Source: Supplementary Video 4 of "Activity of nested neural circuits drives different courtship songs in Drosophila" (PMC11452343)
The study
The authors use two-photon calcium imaging of the ventral nerve cord (VNC) in tethered, singing adult male Drosophila melanogaster to ask how neurons behave during the two song types, pulse (separate sound pulses) and sine (continuous hum).

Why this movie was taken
It is an example pan-neuronal trial. jGCaMP7f (brighter when calcium rises) is expressed with a pan-neuronal driver; red light activates CsChrimson in 'song driver' neurons to induce song. Top left: microphone signal for the right wing, with clock; red box = timing of optogenetic stimulation. Below: VNC outlines with white boxes marking the imaged volume (wing-related neuropils). Right: calcium signal averaged across z-planes, in a black-red-yellow-white scale, apparently raw fluorescence as in Video 3. Recordings of this type used 10 planes, 4 µm apart, 7.1 volumes per s. Clock runs from -2.00 to 7.96 s; no scale bar. Unsure: the Video 3 caption, to which this one refers, also says 'in dPR1 neurons', but the frame label reads 'Pan-neuro > GCaMP'.

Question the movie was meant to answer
Does calcium in the imaged VNC region change with stimulation and with the sounds produced, and if so where and when?

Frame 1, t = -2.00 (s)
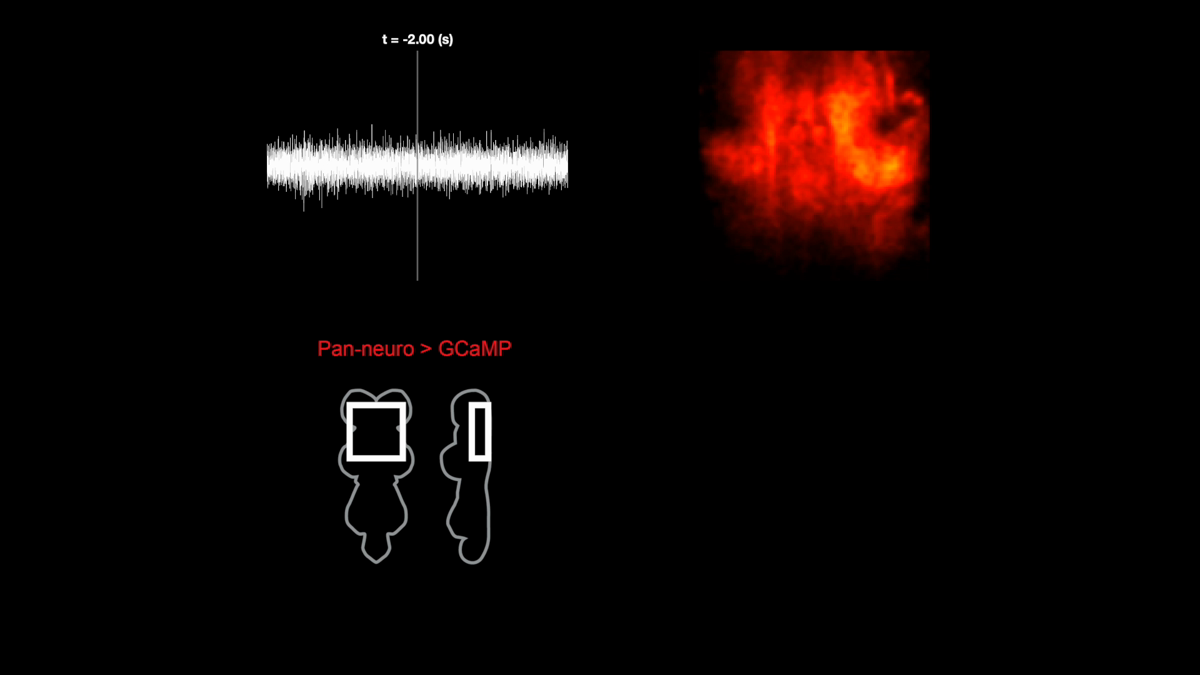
The wing-related neuropil of this male's ventral nerve cord is at rest, two seconds before time zero on the clock. This dorsal tissue is a dense mesh of descending axons, local interneurons and wing motor neuron dendrites. From other work, a courting male usually extends and vibrates one wing. Brain neurons command song through descending axons, while nerve cord circuits pattern it into pulse or sine by recruiting wing-control motor neurons alongside those that power the thorax.

Here red light will open CsChrimson channels and depolarise the song drivers, while jGCaMP7f reports calcium across essentially all neurons. The test is whether the network's activity follows the stimulus, the song or both. Because the reporter is pan-neuronal and planes are averaged, each bright patch pools many neurons, so excitation of a few cells, or inhibition, could be hidden.

The male is not singing: the right-wing microphone picks up only continuous noise, without a clear pulse train or hum, and no stimulation box is in view. The neuropil already glows, more strongly on one side. In raw fluorescence this probably reflects neurite density, expression, tilt or depth as much as resting calcium, so it is the baseline for judging change, not evidence of one-sided activity.

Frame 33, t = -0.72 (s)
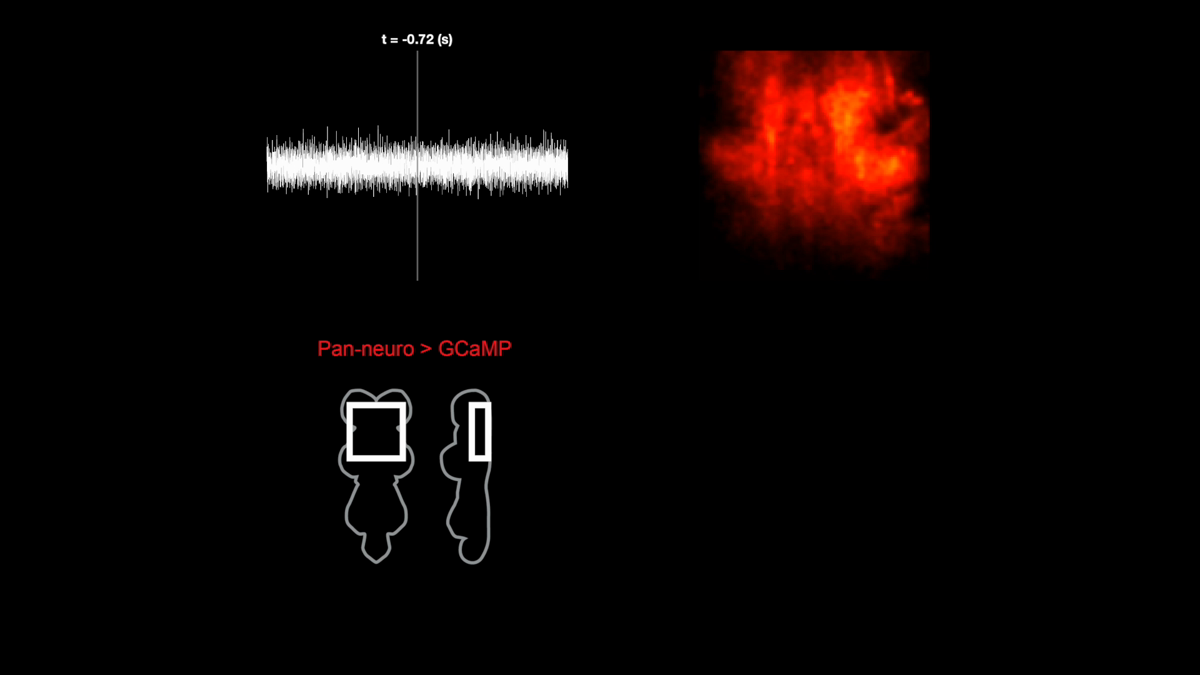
The wing neuropil is settling to its unstimulated baseline, with no new calcium event over these 1.3 s. jGCaMP7f keeps the same layout, including the brighter side, but falls by about 10-15% in the posterior midline and in the posterior lateral neuropil of both sides, mostly within the first 0.6 s. The anterior neuropil does not fall, so bleaching or a general brightness change is a poor explanation. These neurons were probably a little more active before the movie begins and are now winding down, though what engaged them is out of view.

The male remains silent, as the microphone records only steady noise. The trace shows about 0.8 s of sound on either side of the cursor, so it barely passes time zero and says nothing yet about how fast light recruits song. No stimulation box is visible. The brighter side keeps its lead as the signal settles, which supports a fixed feature of the tissue or its imaging, although steady tonic activity would look the same.

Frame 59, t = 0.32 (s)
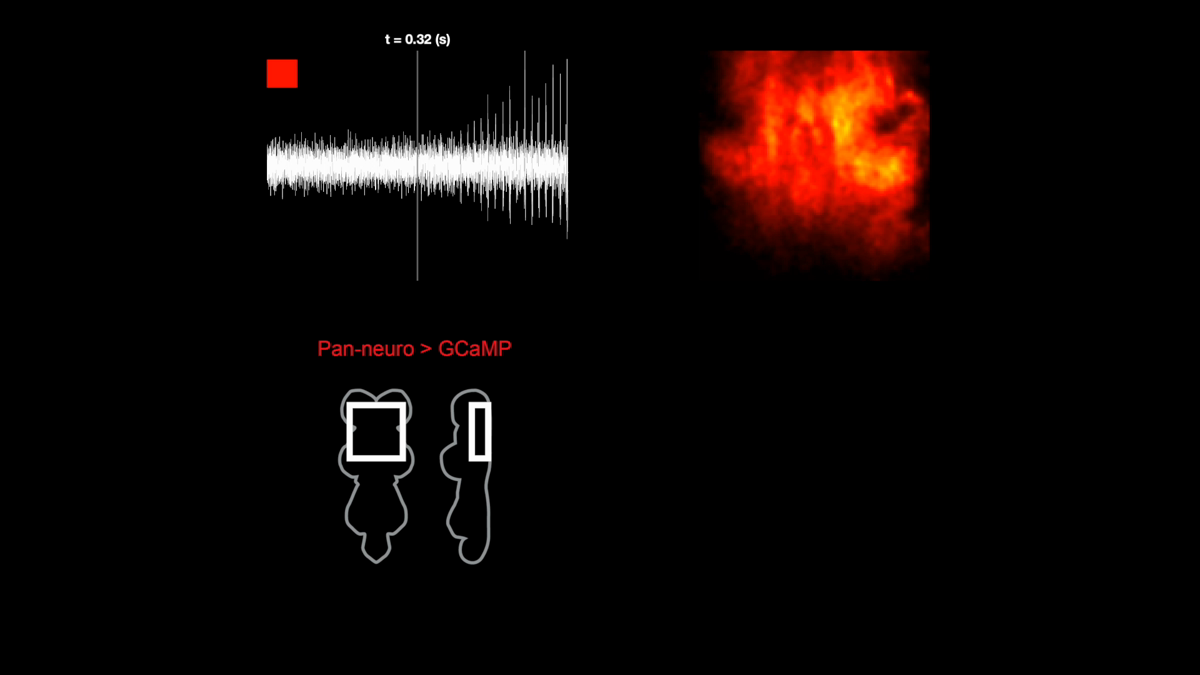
Song-related circuits in the wing neuropil are now being recruited in sequence, and their calcium rises before the right-wing microphone picks up clear song. The light comes on at about 0.04 s. In the first volume after that, jGCaMP7f is already up by roughly 7-20% in the anterior and longitudinal neuropil, while the posterior midline and posterior lateral neuropil hardly change. By 0.32 s these posterior regions jump too, to about 25-35% above baseline, with the lateral gain clearest on the already brighter side. The uneven, staged rise argues against light leakage. It probably reflects descending or ascending song-driver axons and their first targets firing before local premotor and motor circuits join, although the reporter cannot tell these cells apart.

The sound ahead of the cursor shows pulses emerging from the noise at about 0.55 s and growing, spaced roughly 40 ms apart as in *D. melanogaster* pulse song. The lead suggests that circuit recruitment precedes audible wing movement, though quiet early wing movements or song from the other wing could be missed, and volumes are 0.14 s apart.

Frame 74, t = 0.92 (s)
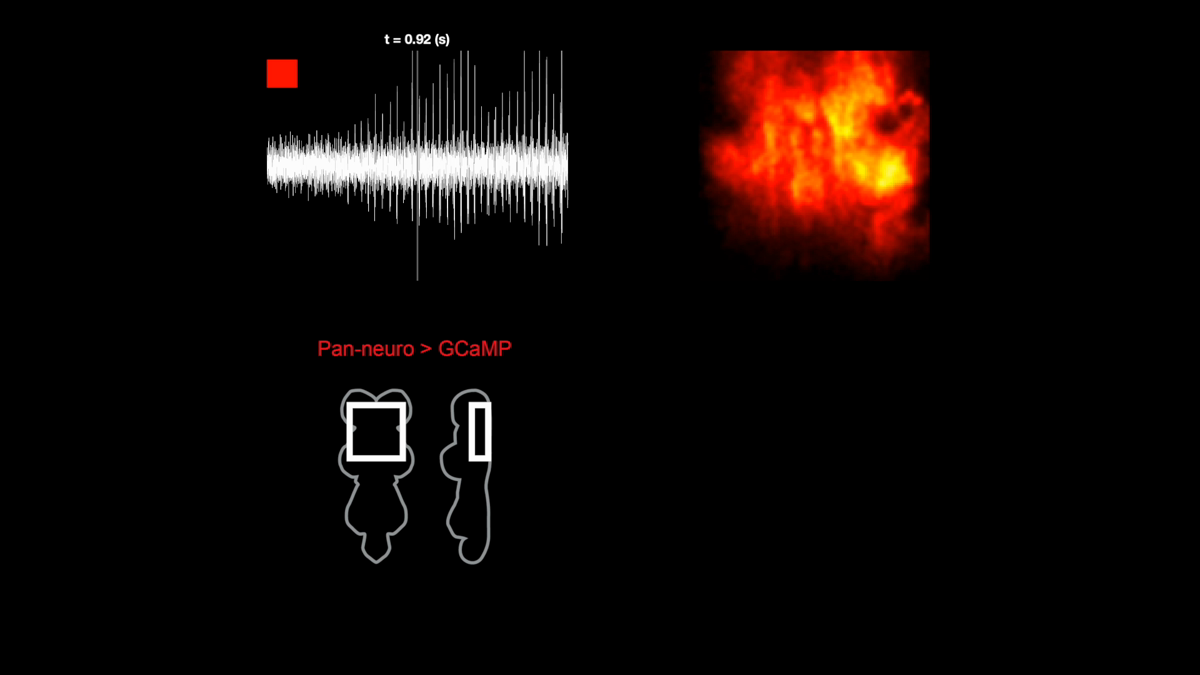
The song circuit has gone from recruitment to sustained output: the male is now singing pulse song while calcium in his wing neuropil keeps building under continued light. Pulses reach the cursor from roughly 0.55 s and swell over the next few hundred milliseconds, yet stay about 40 ms apart. The rhythm is therefore set almost from the start, while loudness grows, probably as wing extension and motor drive increase.

jGCaMP7f keeps climbing to 0.92 s, slowing but not levelling off. The absolute gain is largest in the posterior lateral neuropil of the already brighter side, now nearly 60% above its baseline, and the posterior midline is up by a similar proportion. The lateral neuropil of the dimmer side has also risen, by about 40%, so both sides are being recruited and raw brightness exaggerates the difference. No flicker follows individual pulses, as expected when each volume spans three or four of them and the indicator decays slowly.

Stimulus and song now overlap, so the added calcium could reflect descending drive, pattern-generating and motor neurons, or sensory feedback from the beating wing.

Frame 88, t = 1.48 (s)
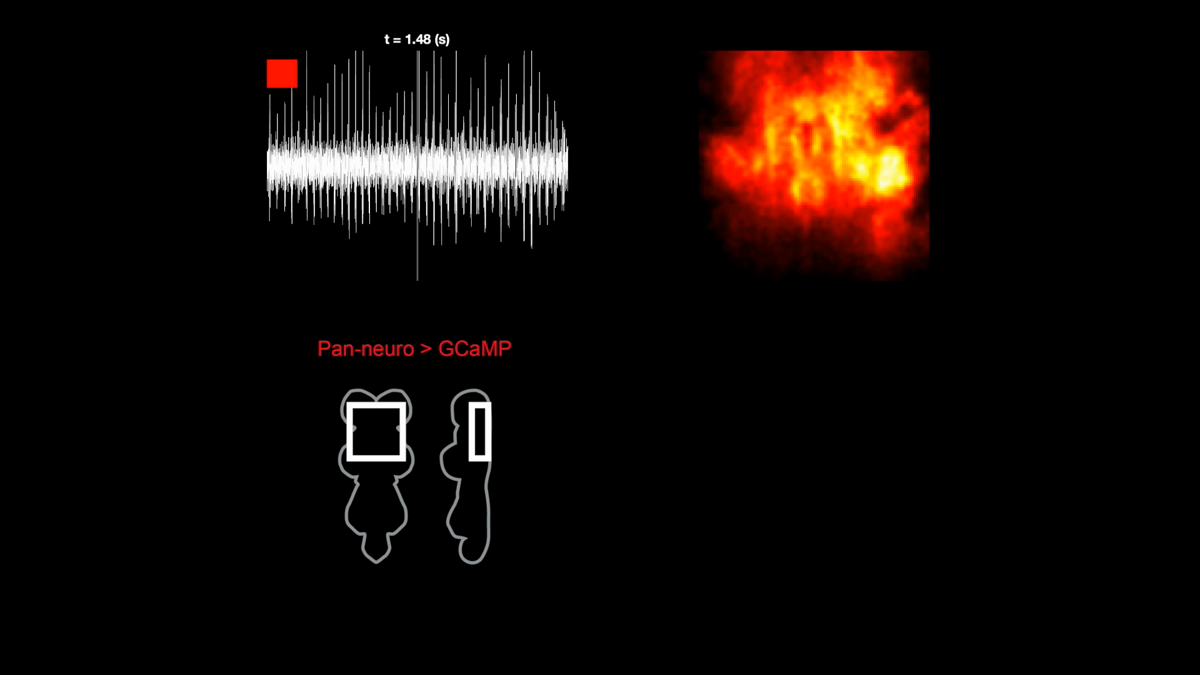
The wing circuits keep accumulating calcium while the pulse rhythm holds, so the network has not yet settled under continuous light. jGCaMP7f climbs steadily through this interval: the posterior lateral neuropil on the brighter side nears the top of the display scale. A pair of inner bands stands out on either side of a darker midline core and joins behind it in the posterior midline. Measured against each region's own baseline, the lateral gain is close to 90% on the brighter side and about 65% on the dimmer side. Both sides are therefore strongly recruited, and much of the apparent one-sidedness comes from the brighter starting level, although a moderate real bias remains possible.

Pulses still come about every 40 ms, but their loudness dips near 1.3 s and then recovers. Calcium continues to rise through that dip, so the pooled signal does not simply follow sound amplitude. Persistent drive onto premotor and motor neurons, summed by the slow indicator, probably explains this, while amplitude may be adjusted by a few wing-steering motor neurons or by wing posture.

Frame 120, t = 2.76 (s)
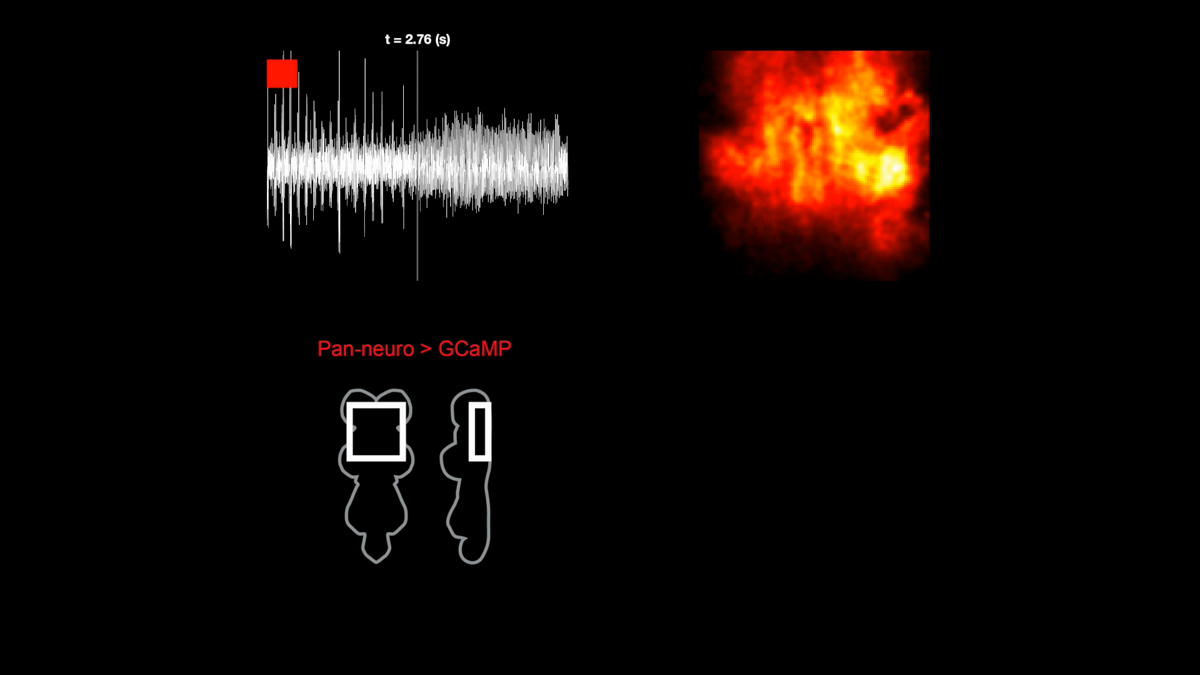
The song network is switching from pulse to sine under continuous light, so the change does not need the stimulus to end. Calcium first completes its climb, levelling off at about 2.0 s and holding to about 2.4 s. Pulses weaken after about 2.1 s and become uneven, and their intervals stretch from about 40 ms to nearly 60 ms before the last clear one near 2.69 s. A low, continuous hum is just taking over at 2.76 s. From other work, the two modes use different wing-steering motor neurons: silencing ps1 motor neurons affects only pulse, and silencing hg1 or hg2 affects only sine [PMC10312520]. Motor recruitment is therefore probably being reweighted rather than shut down.

The wing neuropil keeps most of its calcium through the weakening pulses, reinforcing that its pooled signal does not track loudness. Around the last pulse, jGCaMP7f then drops by about 5-7% within one volume in the posterior midline and the posterior lateral neuropil of the brighter side, while the outer longitudinal bands barely change. The cord does not shift measurably, so this local fall more likely reflects neurons tied to pulse song beginning to disengage.

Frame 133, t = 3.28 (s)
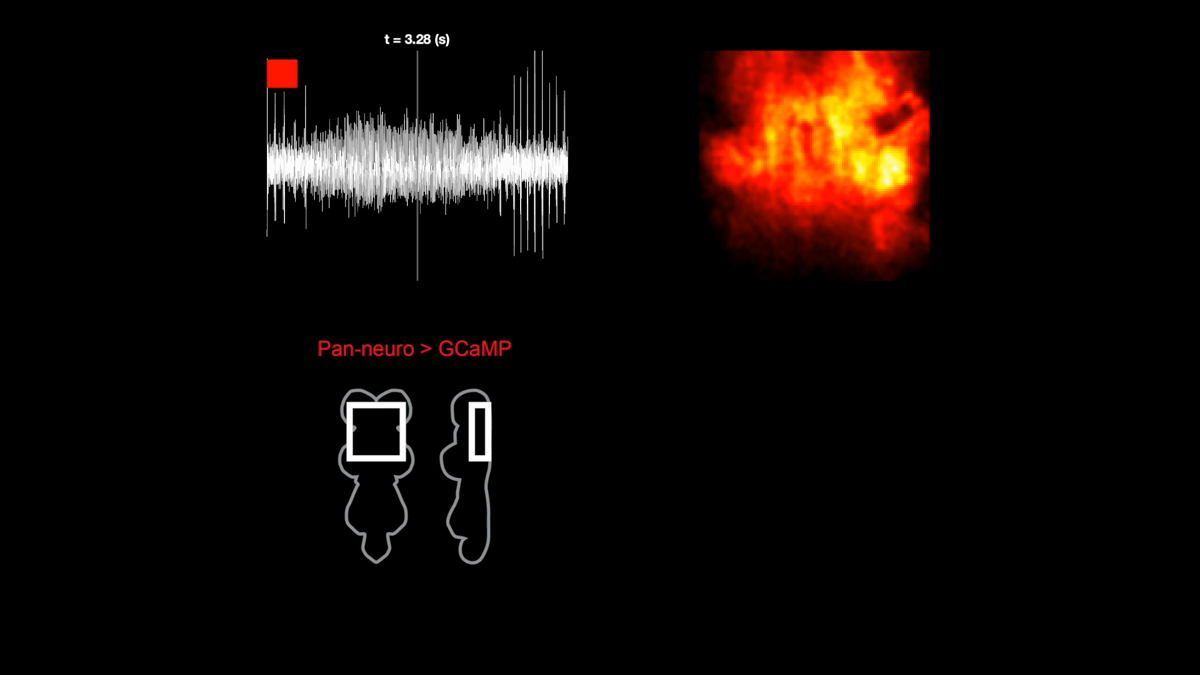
The song network sustains sine under unbroken red light while most of the wing neuropil stays highly active, so the hum is an active motor state rather than song winding down. The hum peaks around 3.0-3.1 s and is still strong at the cursor.

Calcium does not fall uniformly. The posterior midline, including the inner bands that flank the dark midline core, loses about a third of its gain over baseline within the first 0.3 s of the hum and stays lower. The posterior lateral neuropil of the brighter side also falls, by about a tenth of its brightness, yet remains far above rest. The outer longitudinal bands, the anterior neuropil and the dimmer-side lateral neuropil hold. The earlier dimming was therefore not just fluctuation: neurons in two places are probably less active in sine, and slow indicator decay would blur their switch-off. Many others seem to be engaged in both modes. The tissue stays in register, so cord movement within the plane is unlikely, but one switch cannot yet rule out adaptation to the light.

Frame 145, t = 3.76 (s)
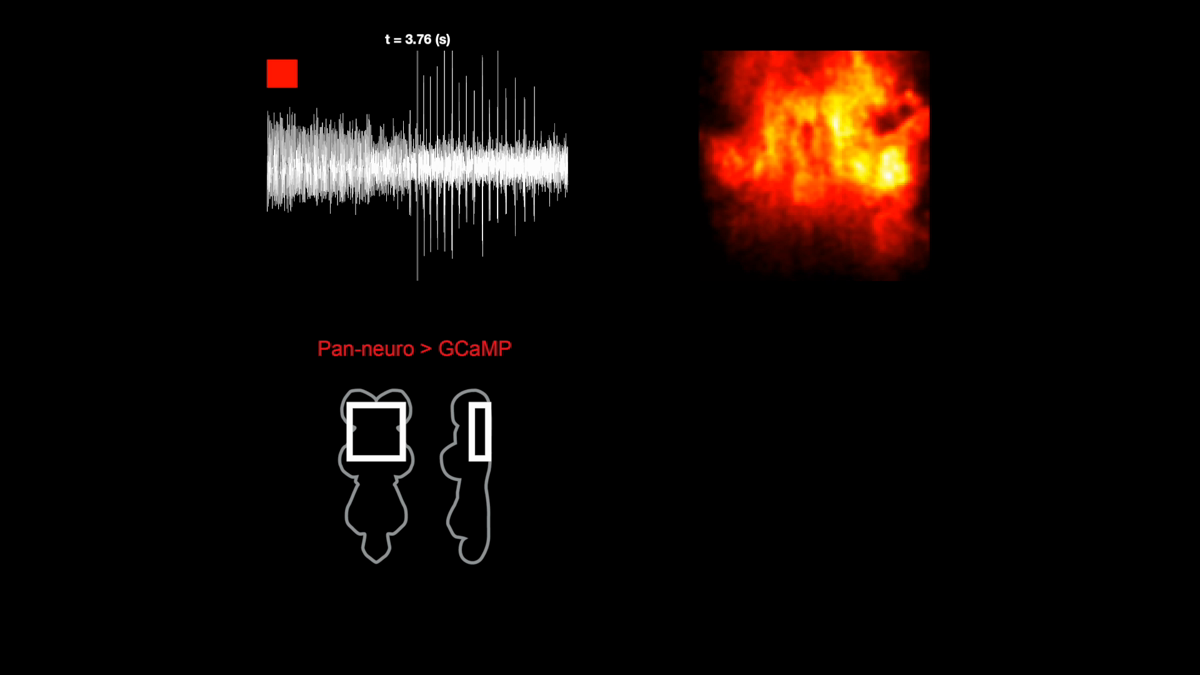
The song network is switching back from sine to pulse with the red light still on, so the same steady drive supports changes in both directions. The hum drops sharply at about 3.5 s, lingers weakly for roughly 0.2 s, and gives way to the first weak pulses at about 3.72-3.76 s. These are already just under 40 ms apart, suggesting that the pulse-timing circuit restarts close to its set rhythm. State-dependent inhibition or adaptation within the song circuit could tip the balance, but neither is visible here.

The posterior midline stays low until 3.56 s, then gains about 6% in the volume that coincides with the first pulses. This exceeds volume-to-volume noise and is the direction expected of pulse-preferring neurons, though it is a single volume at onset. The posterior lateral neuropil of the brighter side has not yet changed. The outer longitudinal band of that side and the anterior neuropil creep up by roughly 3-6% during the later hum, before pulses begin. That could be sine-related activity or slow drift in shared drive, and needs to repeat to mean more.

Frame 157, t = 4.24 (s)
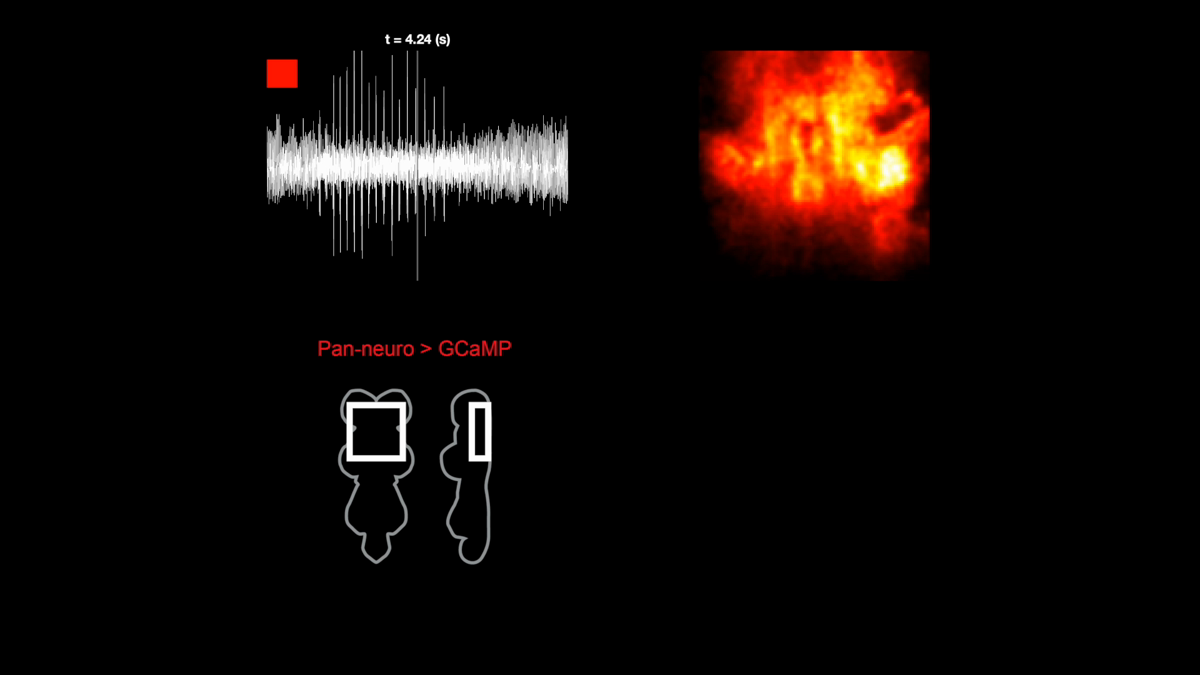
The song network holds pulse mode through this bout, and calcium climbs again in the posterior midline neuropil, the part that dimmed when the hum began. jGCaMP7f there recovers to near its level in the first pulse bout over about 0.3-0.4 s and stays up. The rise includes the inner bands on either side of the dark midline core, while the outer longitudinal bands do not gain. This turns the gain at pulse onset into a sustained rise and strengthens the case for a pulse preference. Adaptation to constant light would not predict such a recovery, and the cord stays in register, so movement is a poor explanation. Some neurons there are probably re-engaged to drive or time pulses, or receive feedback from the pulsing wing.

The posterior lateral neuropil of the brighter side gains about 10% over the same pulses, reversing its fall during the hum. It therefore carries a pulse-related component on top of larger activity shared by both modes.

Pulses run a little under or about 40 ms apart and then begin to slow slightly as the train fades.

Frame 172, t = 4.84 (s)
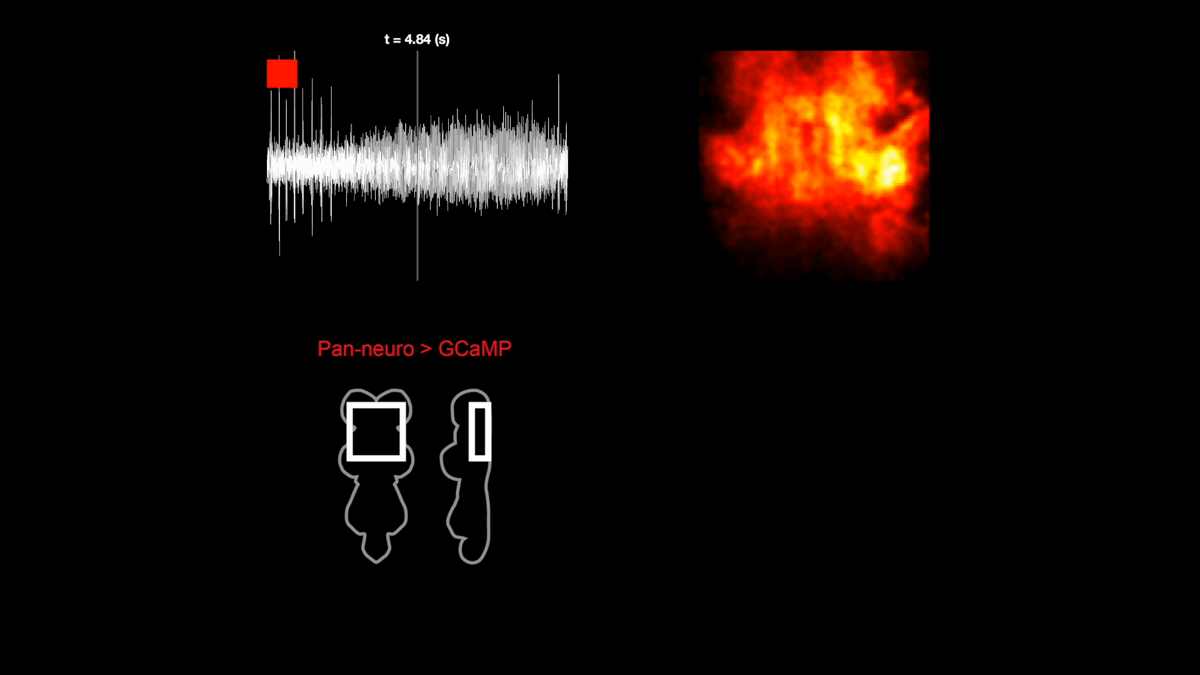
The song network has switched from pulse to sine a second time under the same red light, and the posterior midline neuropil loses calcium again. Pulse intervals stretch from about 40 ms to roughly 50 ms before the last pulse near 4.38 s. After about 0.1 s of near quiet, the hum grows from about 4.5 s and is strong by 4.84 s. jGCaMP7f in the midline begins to drop in the volume just after the last pulse, at 4.44 s, before the hum is established, and falls by about 13% by 4.84 s. Having now fallen, recovered and fallen with song mode, it fits pulse-preferring neurons better than steady adaptation. The early start suggests that they disengage as pulsing ends, but volumes 0.14 s apart and slow indicator decay leave the exact moment open.

The posterior lateral neuropil of the brighter side falls alongside it, by about 9%, for the second time at a pulse-to-sine switch. Its pulse-related component is thus repeatable, although most of its activity persists. The outer longitudinal bands stay high, again suggesting neurons shared by both modes.

